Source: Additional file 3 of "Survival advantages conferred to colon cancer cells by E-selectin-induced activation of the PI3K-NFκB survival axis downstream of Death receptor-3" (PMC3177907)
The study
The authors pass human HT29 colon carcinoma cells over cultured human umbilical vein endothelial cells (HUVEC) in a laminar flow chamber, and ask whether Death receptor-3 (DR3) on the cancer cells has a role in their adhesion. They use a DR3 antibody or DR3 siRNA, each with its own control.

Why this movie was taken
It is the control for the siRNA experiment. The HT29 cells were electroporated with a control siRNA against unrelated mRNAs. They were labelled for 30 min with Calcein AM (green, live cells) and added to the medium circulating over the HUVEC layer. The HUVEC, grown on gelatin-coated slides, had been treated with IL-1β (20 ng/ml, 4 h) to induce E-selectin; no label is described for them. Shear stress 1 dyne/cm2; 2 × 10^6 HT29 cells per assay. Single panel, fluorescence microscope, ×20. Frame interval and scale are not given, no clock is printed, and many frames are repeats.

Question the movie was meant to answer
How do control-siRNA HT29 cells behave over IL-1β-treated HUVEC under flow, and do any attach?

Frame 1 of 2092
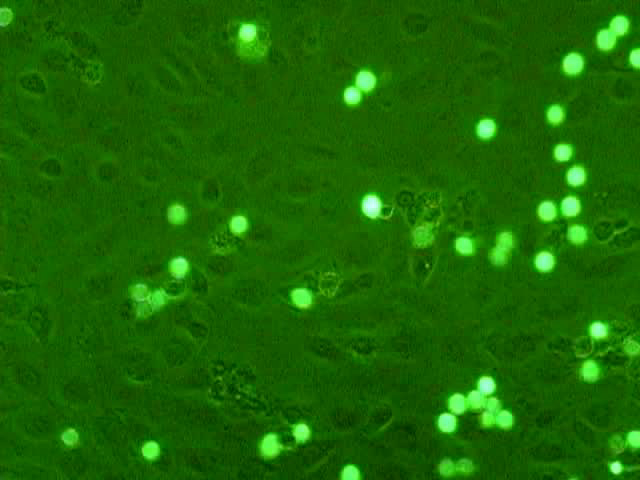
Live HT29 colon carcinoma cells are spread over a HUVEC monolayer that stands in for an inflamed vessel wall. IL-1β drives endothelial cells, through NF-κB, to make E-selectin and display it on their surface. In other flow studies, E-selectin forms fast, force-bearing but short-lived bonds with sialyl-Lewis-type sugars on tumour cell proteins and lipids, so a passing cell is slowed, rolls or is held. DR3 has been proposed as one carrier of such ligands on HT29. Here the control siRNA should leave DR3 intact, so this run gives the baseline for capture at 1 dyne/cm2.

About forty HT29 cells are already in view, their esterases having trapped calcein inside intact membranes. They are round, with no sign of spreading, as expected for cells in suspension or only recently tethered. Several sit in pairs or clusters, which could come from clumping before entry or from capture beside cells already held. A few are dim, probably from poor loading or dye leakage, perhaps after electroporation. Beneath them, the unlabelled HUVEC show as faint, flat outlines in a largely continuous layer, with some granular, rounded cells that may be damaged. The sharp, unstreaked HT29 suggest slow or arrested cells, but one frame cannot establish adhesion; holding position under flow would.

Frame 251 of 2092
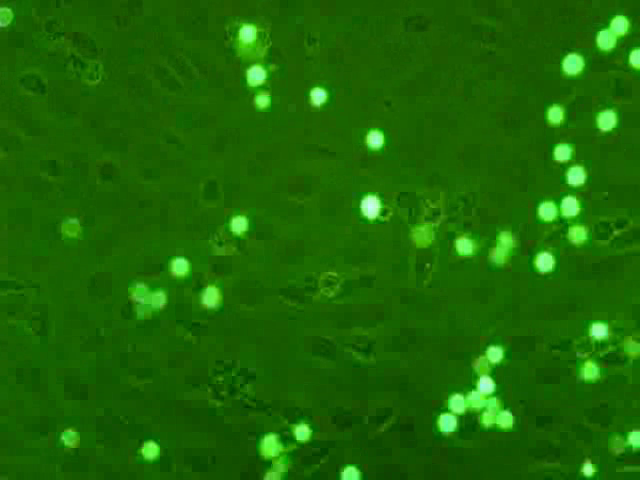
Flow is sorting the HT29 cells into two adhesive states: most hold their place, while a minority creep downstream. The blurred streaks of free cells crossing in a single exposure show that the current is running, so the thirty or so cells that stay put are resisting shear.

The creeping cells keep moving but travel far slower than the streaks, as expected if E-selectin bonds break at the rear while new ones form in front. Their speeds differ: one central cell rolls about five diameters and slows to under half its pace, its neighbour creeps less than two diameters at a nearly constant rate, and a dimmer cell further downstream speeds up, probably reflecting local E-selectin density or each cell's ligand load.

Held cells also catch others. Two pairs drift in: one, a bright and a dim cell, lodges against the large cluster; the other, both dim, lodges against a held couple further downstream. Each pair swings around its anchor without being swept off, so HT29-to-HT29 contact probably adds to capture. One small, bright cell, held at first, later slips downstream, showing that arrest can be reversible. The movie alone cannot identify E-selectin or DR3 as the bond.

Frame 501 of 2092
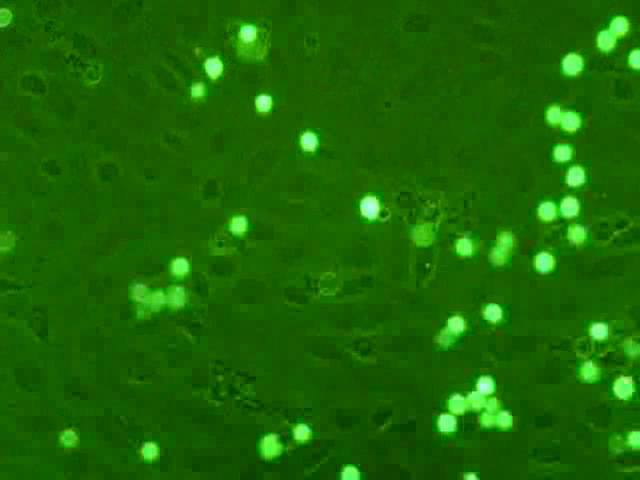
HT29 cells are making and losing holds in a stop-and-go way, which is what rolling on short-lived bonds should look like. Of the two central cells, the slower nearly halts midway and then speeds up again, while the one that had slowed earlier keeps creeping, so its slowing was not the start of firm arrest. The small cell that had slipped loose runs on, then slows sharply, as if bonds formed again downstream.

Arrested HT29 cells still act as stopping points. One creeper halts on touching a held cell in the upstream group, and another joins the small downstream cluster; both are still there now. This contact is not always lasting: the bright-dim pair comes free of the large cluster and creeps away together while the cluster's core holds, and the dim pair slides off its held couple and leaves. Chance differences in the endothelium beneath could also explain these stops.

New cells arrive from upstream as dim ones leave downstream, so a stable arrested majority coexists with a changing rolling population.

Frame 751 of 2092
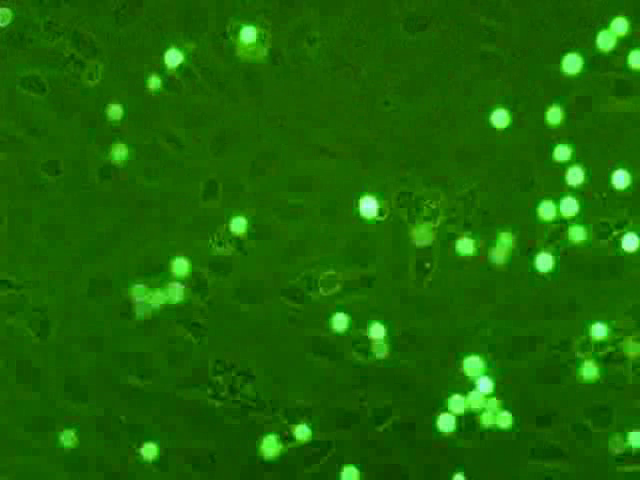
HT29 contact is proving to be a temporary brake rather than a lasting anchor. The upstream creeper that had halted beside a held cell works past it, pauses on its downstream side and then rolls away. A newly arriving large cell slows abruptly on reaching the big cluster and inches along its edge without sweeping the cluster loose.

The freed bright-dim pair pivots until its dim member trails, then slows. A single cell catches up, passes close against it and carries on, so touching does not guarantee capture. The pivot suggests that the pair's tethers load unevenly, with the dim cell perhaps dragging.

The two former central cells also differ: one speeds up, then almost stops, while the other accelerates. This fits bonds continually breaking and reforming, probably with E-selectin. Most HT29 still hold while free cells streak past, so the control population keeps firm and rolling adhesion side by side.

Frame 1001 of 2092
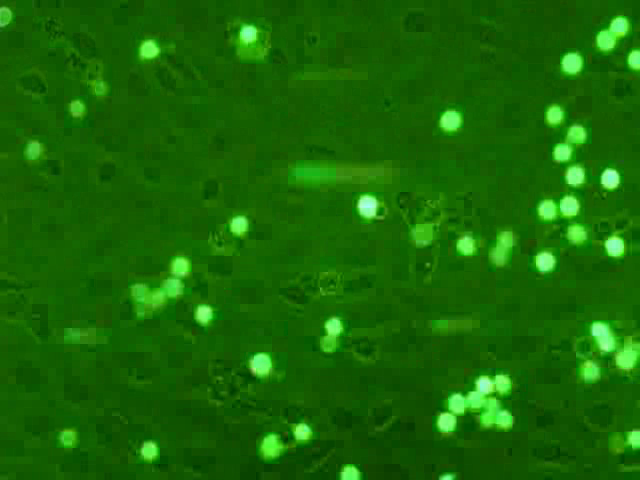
HT29 cells are trading places on adhesive sites while the firmly held cells beneath them stay put. The large cell that had inched along the big cluster rolls free, slows sharply beside the bright-dim pair, slips around the dim member and accelerates downstream. A newcomer then decelerates onto the cluster's upstream shoulder, and the core survives both encounters. Others come to rest beside the upstream held cells, adding to local crowding.

The cell that had passed the pair keeps rolling in bursts and near-stops with no neighbour touching it, so endothelial contact alone seems able to brake a cell, probably as E-selectin bonds form and fail. Where HT29 cells touch, a held cell may add weak adhesion or shelter from flow. The pair creeps on with its dim member now slightly ahead, which weakens my idea that this cell was dragging. Free cells still streak past, so shear persists and capture remains selective.

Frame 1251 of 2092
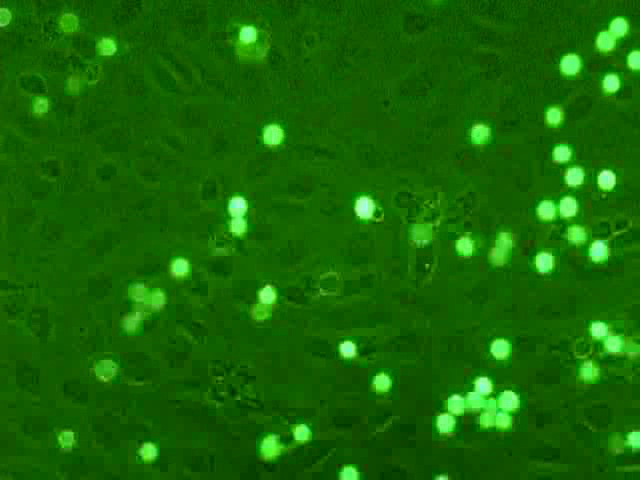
Held HT29 cells are acting as relay points: rolling cells pause against them, slip around and leave, and others take their place. The newcomer on the big cluster's upstream shoulder works over the top and rolls away downstream, while a fresh cell stops almost abruptly on that flank and stays. Another cell lodges beside a solitary held cell and slowly swings around it without dislodging it, so capture needs no large cluster.

Cells with no neighbour also brake. The bright-dim pair slows to a creep, and a large roller decelerates sharply on open endothelium, consistent with new bonds, probably to E-selectin. A small bright cell apparently creeps from the upstream group, jumps downstream and nearly stops, as if its last tethers failed before others formed.

Several rollers dim near the downstream edge; uneven illumination may explain this, so my earlier suggestion of poor loading or leakage is less secure for dim cells there.

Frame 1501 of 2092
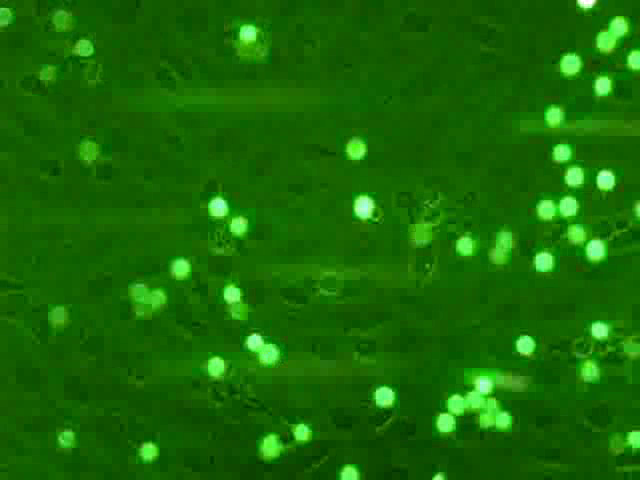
Individual HT29 tethers are failing while most of the held population stays put, so release now shows up even where cells touch. The cell on the big cluster's upstream flank edges onto the core's shoulder, slips over the top within about ten frames and creeps off downstream, while the core keeps its arrangement; its tethers were weaker than those beneath it. Near the centre, the cell that had swung around a solitary one inches downstream until a gap opens, while its partner never moves; the partner's grip on the endothelium evidently outlasts their mutual contact. A dim cell likewise peels off the downstream group.

A cell freed from an upstream trio almost stops on open endothelium, then quickens, consistent with renewed selectin-type bonds. Two rollers meet when the larger catches the smaller, too recently to call adhesion. The bright-dim pair has pivoted back, dim member trailing, so neither is a fixed drag. Streaks, one crossing the big cluster, show that fast cells can pass uncaptured.

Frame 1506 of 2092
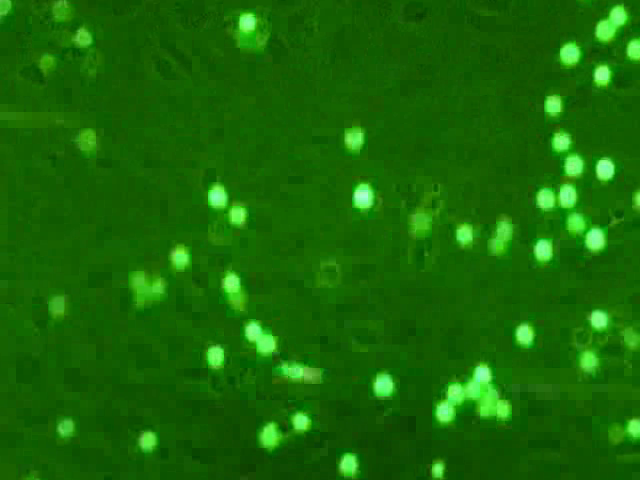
HT29 cells keep their holds over this very short interval, with no clear arrest or release. Every cell shifts sideways, across the flow, by the same amount as the endothelial outlines; that is the view moving, not migration, and it accounts for the cells gained or lost at those two edges.

The useful event is a free cell's encounter with the big cluster. Its streak has cleared the cluster's edge and the core is unchanged, so it was neither caught nor able to knock a held cell loose. A similar short streak now lies downstream in the same lane, possibly the same cell, but I cannot link the two. Near contact is thus not enough for capture: a fast cell probably passes above the HUVEC surface, or too quickly for selectin-type bonds to form. Rollers barely advance while it crosses, underlining how strongly tethering slows them.

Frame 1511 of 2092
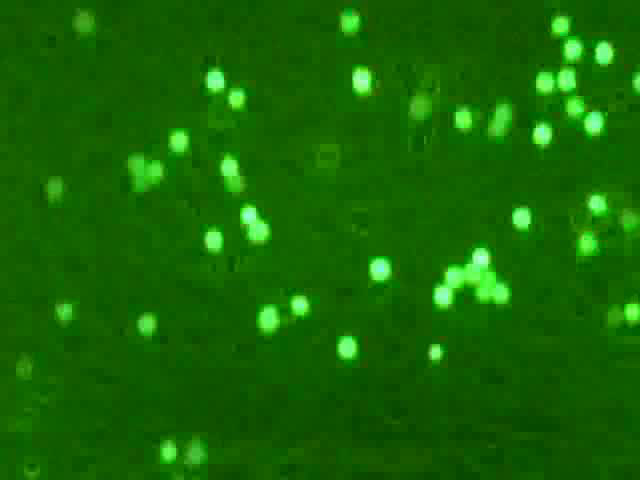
HT29 cells stay tethered while one free cell is swept past them. Its streak covers about nine cell diameters in four frames, the same stride as from the big cluster to its last position, and then leaves the view downstream; the steady stride in one lane makes it likelier that the streak I could not link earlier was one cell. It passes close by a touching pair of rollers and a lone slow roller without being caught. In that time the rollers shift by only a fraction of a cell diameter, and the big cluster keeps its arrangement. The touching pair creeps on with its larger member pressed behind the smaller, so their contact persists, though it has not arrested them.

The HUVEC outlines and nearly all HT29 shift together across the flow because the view is still moving, so cells lost at that edge have not detached. The HUVEC now exposed carry few HT29, just two bright cells near the downstream end. Capture is therefore uneven, perhaps because E-selectin or cell delivery varies between lanes; one frame cannot show whether those two are held.

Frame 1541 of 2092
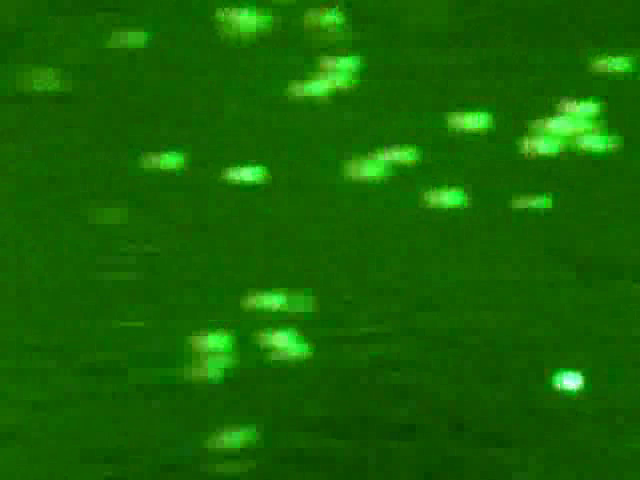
HT29 cells hold even as the view shifts across them, while one cell breaks away and outruns the rollers. The view first settles, then slides downstream along the flow, so the streaks in the current frame are held cells smeared by that movement, not a mass release. The big cluster and most other cells keep their spacing.

The single sharp cell is the moving one. It lingers near the upstream edge, advances about one diameter, then covers roughly six relative to the HUVEC, keeping pace with the view. It is slower than free cells, so it has probably lost most of its tethers but still runs close to the endothelium.

Among the rollers, the pair's larger member swings round from behind to lie beside the smaller, near a lone slow cell.

The two bright cells I could not judge earlier prove to be held, within a small group. With sharper focus, the sparse lane shows HUVEC outlines, so missing endothelium is an unlikely reason for its low capture; uneven E-selectin or cell delivery remain possible.

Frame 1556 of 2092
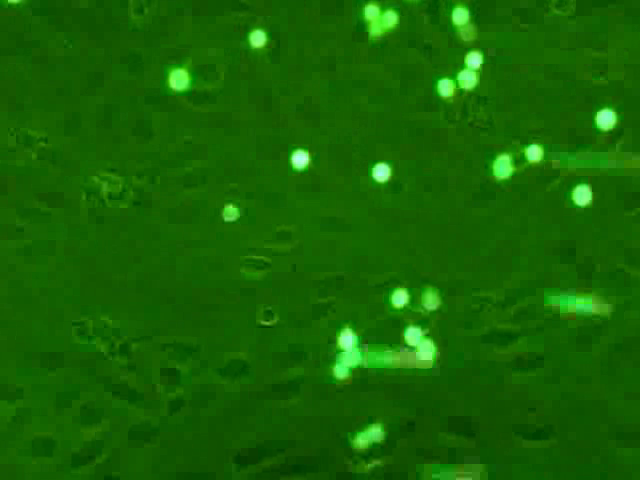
The held HT29 cells keep their grip while free cells stream past again. As the view settles, every cell smeared in the previous frame returns as a round, sharp cell in the same arrangement, confirming that none had been released. The big cluster has only left the view upstream.

The cell that broke away runs on downstream at first at about the same rate as before, still a little slower than free cells. What is probably the same cell then speeds up, streaking in the same lane over several diameters in one exposure before it leaves. Release thus looks gradual: creeping, then faster, then free, as if the last tethers were failing in succession.

In contrast, a small dim cell creeps less than one diameter, consistent with rolling on short-lived bonds. Several new streaks appear, one crossing between a held trio and a doublet without disturbing either; no capture is visible yet. The newly exposed downstream HUVEC look largely continuous but carry almost no HT29, so capture is patchy, perhaps through local E-selectin levels or depletion of cells upstream.

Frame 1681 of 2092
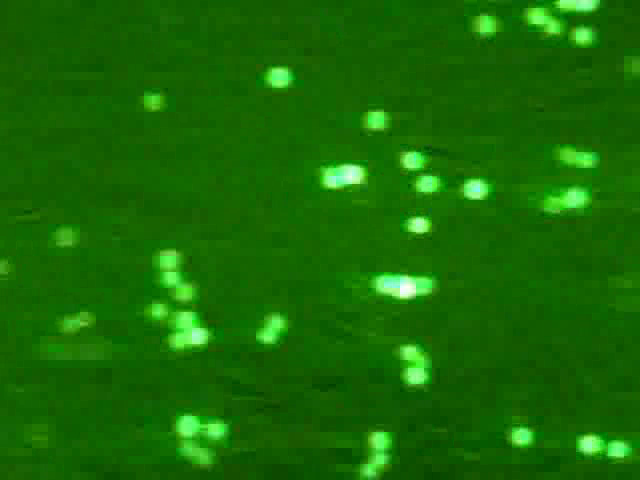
A pair of HT29 cells is caught directly from the flow, while a slow roller nearby breaks loose, so capture and release go on together. The pair enters as a fast, blurred streak, covering several diameters every four frames, then stops within about eight frames on open endothelium, touching no held cell, and stays until it leaves the view. Such abrupt braking fits new endothelial tethers, probably selectin-type. The roller goes the other way: it creeps, then quickens over about twelve frames into a free streak.

Captured HT29 recur far along the endothelium: as the view travels downstream, it leaves the sparse lane and reaches new doublets, triplets and clusters, about forty cells in the current frame. This weakens my depletion idea, because a suspension stripped of adhesive cells should leave the downstream endothelium bare. Patchy E-selectin or uneven delivery fits better, though neither is measured.

Most cells keep their spacing while crossing the view, so they are held. A minority still roll: several single cells creep past neighbours that stay put, and a doublet turns as it creeps.

Several cells look dim and ring-like at the downstream edge but fluoresce strongly once further inside, strengthening the case for uneven illumination over calcein loss.

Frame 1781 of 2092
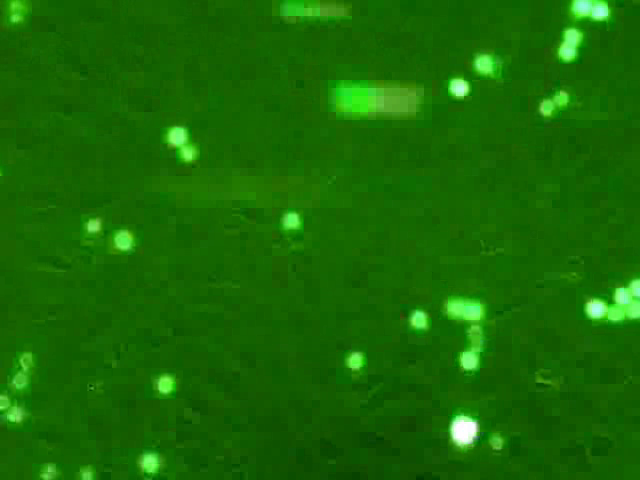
HT29 cells keep meeting endothelium that can hold them, but grip varies even between neighbours. As the view travels further downstream, a compact cluster and several doublets keep their spacing as they cross it, so they are held against shear.

Other cells creep past these fixed points. The largest, brightest cell advances about two diameters relative to the cluster and draws away from a small dim neighbour. A doublet moves almost two diameters past a faint, ring-like body that stays put. Earlier, a single cell that had barely moved broke away, ran about seven diameters in a dozen frames, overtook a slow roller in the next lane without touching it, and stopped again on open endothelium. Losing one set of tethers therefore need not mean escape; fresh bonds, probably to E-selectin, can catch the cell again. Free cells still streak by, one broad enough to be a clump or out of focus.

Most dim cells brighten inside the view, but a few ring-like bodies do not, so uneven illumination cannot explain them all; they may be HT29 that lost calcein, or damaged HUVEC.

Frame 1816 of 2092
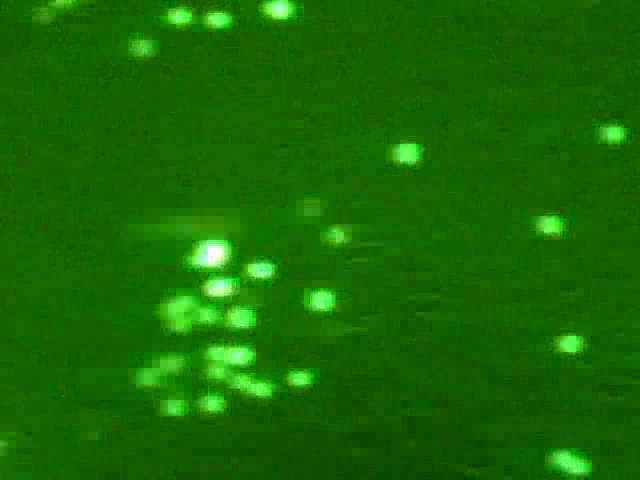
HT29 capture is again strikingly patchy: about twenty cells crowd onto one stretch of endothelium, while the HUVEC around it carry only scattered cells despite outlines that look largely continuous. The group keeps its spacing while the view is still and again as the view slides downstream, so its members are held; their stretched shapes come from that slide. A local E-selectin-rich patch, or held cells slowing later arrivals, could have built this group, but its assembly was not seen.

Outside it, a lone cell upstream creeps about one diameter past neighbours that stay put, as expected of rolling on short-lived bonds. A free cell streaks past this creeper at contact distance, is not caught and does not sweep it loose. Another streak skims the group's edge without visible capture.

Many ring-like members fluoresce fully once further inside the view, so they retain calcein and are probably live. One isolated ring stays dim, so some dye loss remains possible.

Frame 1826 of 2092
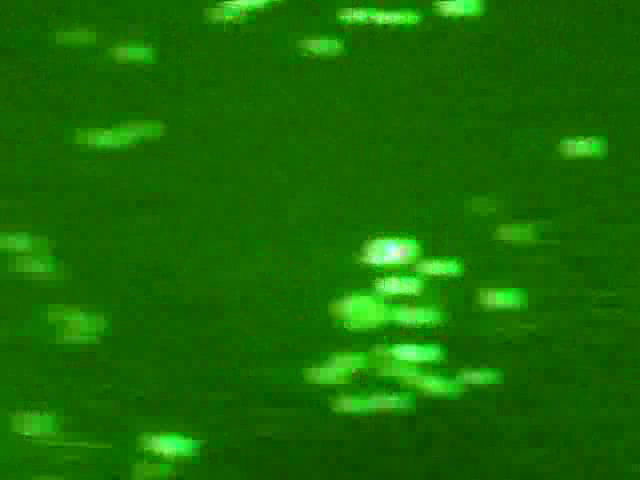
The HT29 group keeps its grip over this short interval, and the free cell skimming its edge has gone without being caught or pulling a member loose. As the view slides downstream, the group, the cells around it and the HUVEC texture move together with unchanged spacing, so I see no clear rolling or release. The stretched cells are smeared by that slide.

When the view slows mid-interval, the group resolves into round singles, doublets and a tight trio, many separated by visible gaps. It is therefore not one aggregate hanging from a few anchors; most separate units probably have their own tethers to the endothelium. That fits a locally adhesive HUVEC patch, perhaps rich in E-selectin, better than clumping alone, though held neighbours could still have slowed arrivals.

Farther downstream, newly exposed HUVEC carry a few more doublets and small groups. The isolated dim body stays dim even in sharp focus, favouring calcein loss or a damaged cell.

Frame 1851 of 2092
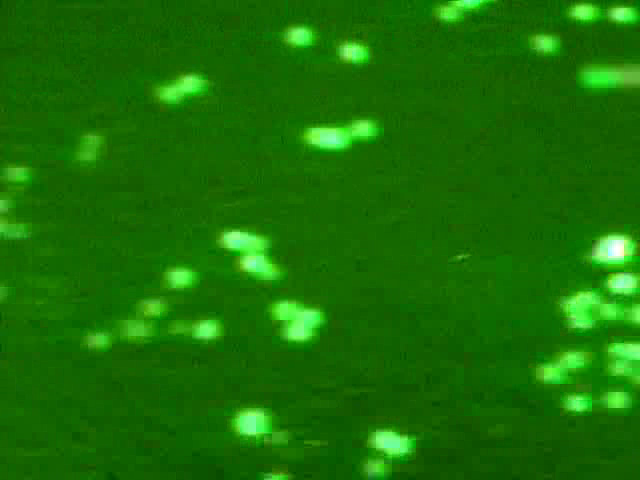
HT29 cells in the crowded group stay anchored while a neighbour beside it rolls, showing that firm and weak adhesion coexist side by side. During a pause in the view, the group's round members keep their positions and gaps under flow, even those with no touching partner. Meanwhile a lone cell on its upstream side creeps about half a diameter downstream, and two single cells farther downstream creep about a third of a diameter, consistent with selectin-type bonds breaking and reforming.

The isolated dim ring seems to inch the same way by about a quarter of its width. If real, this makes it more likely a weakly tethered HT29 that lost calcein than a damaged endothelial cell, but the shift is barely measurable.

As the view then slides downstream, the doublets, a trio and a short chain cross it in unchanged arrangement, so these units are held too. Several fluoresce strongly once away from the edge, indicating retained calcein. A free cell streaks in from upstream; its capture is undecided.

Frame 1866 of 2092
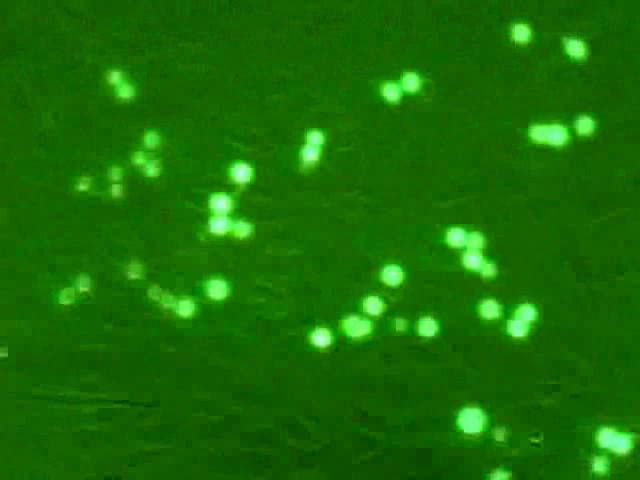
Most HT29 cells here are firmly held: during a pause in the view the triangular set, the chain of four and the scattered doublets keep their positions, and after the view slides downstream again their spacing is unchanged. One single cell beside a held doublet is the exception, creeping downstream by nearly half a diameter so that a gap opens between them. Arrest dominates this stretch, probably with enough selectin-type bonds per cell that losing one does not free it.

The free cell I left undecided escapes capture. It skims the edge of a held doublet, its streak shortens just beyond, hinting at slight slowing, and it is then gone; the doublet does not move. A second streak also crosses without visible capture, so flow persists.

Cells that looked dim or ring-like at the downstream edge now fluoresce fully, including one beside a touching pair, so they retained calcein. A small body within the triangular set stays dim, so some dye loss remains possible. Further downstream, newly exposed HUVEC carry more doublets and small groups, extending the patchy capture.

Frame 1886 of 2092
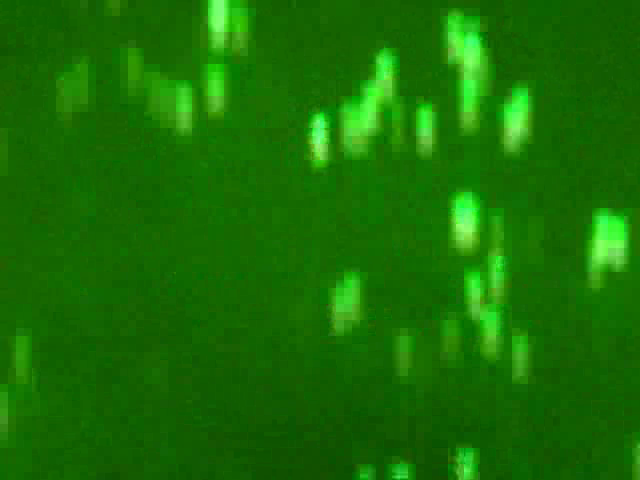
The lone HT29 roller in this mainly arrested stretch keeps going. While the view is still, the single cell beside a held doublet creeps downstream by about three-quarters of a diameter, widening the gap to that doublet, which stays put. It passes alongside the chain of four without touching it. Having no neighbour in contact, it is probably restrained by the endothelium, through selectin-type bonds that break and reform. The chain and the triangular set keep their arrangement.

A free cell streaks over three to four diameters between a bright held cell and a small dim trio. Neither is dislodged in that frame, but the lane then leaves the view, so its capture is undecided.

The current smears run across the flow because the view is moving sideways; they are not released cells. Newly exposed HUVEC carry another small group and scattered cells, with bare endothelium downstream of them, so coverage remains patchy, though whether these cells are held cannot yet be judged.

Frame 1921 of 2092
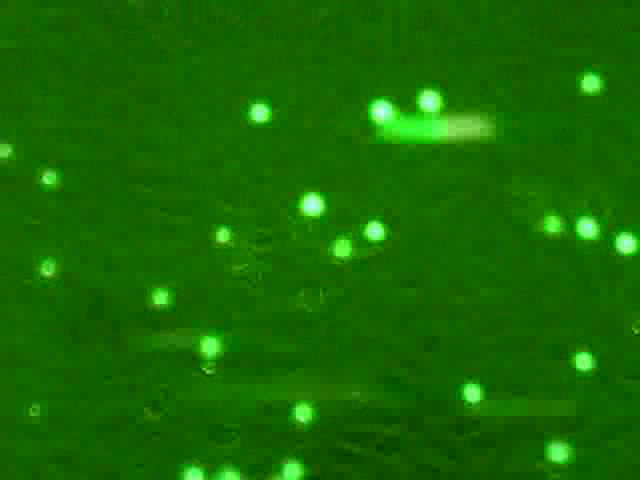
The newly reached HT29 cells sort into the same two adhesive states, and I can now say that most of the small group left undecided is held; one member rolls about half a diameter past the others before the view moves on across the flow. A touching doublet pivots, one cell swinging downstream around a partner that barely moves, as if only that partner were well anchored.

The clearest roller begins less than one diameter from a held cell, creeps away, then speeds up on open endothelium, leaving a gap of four to five diameters. Meanwhile, a cell on the held cell's upstream side edges closer, then nearly stops about one diameter short of it. Such divergence within one lane fits random failure and renewal of selectin-type bonds better than a change in flow.

A nearby triangular trio keeps its spacing, whereas several lone cells creep. Fresh streaks show that shear persists; one skims two cells of that lane, its capture undecided.

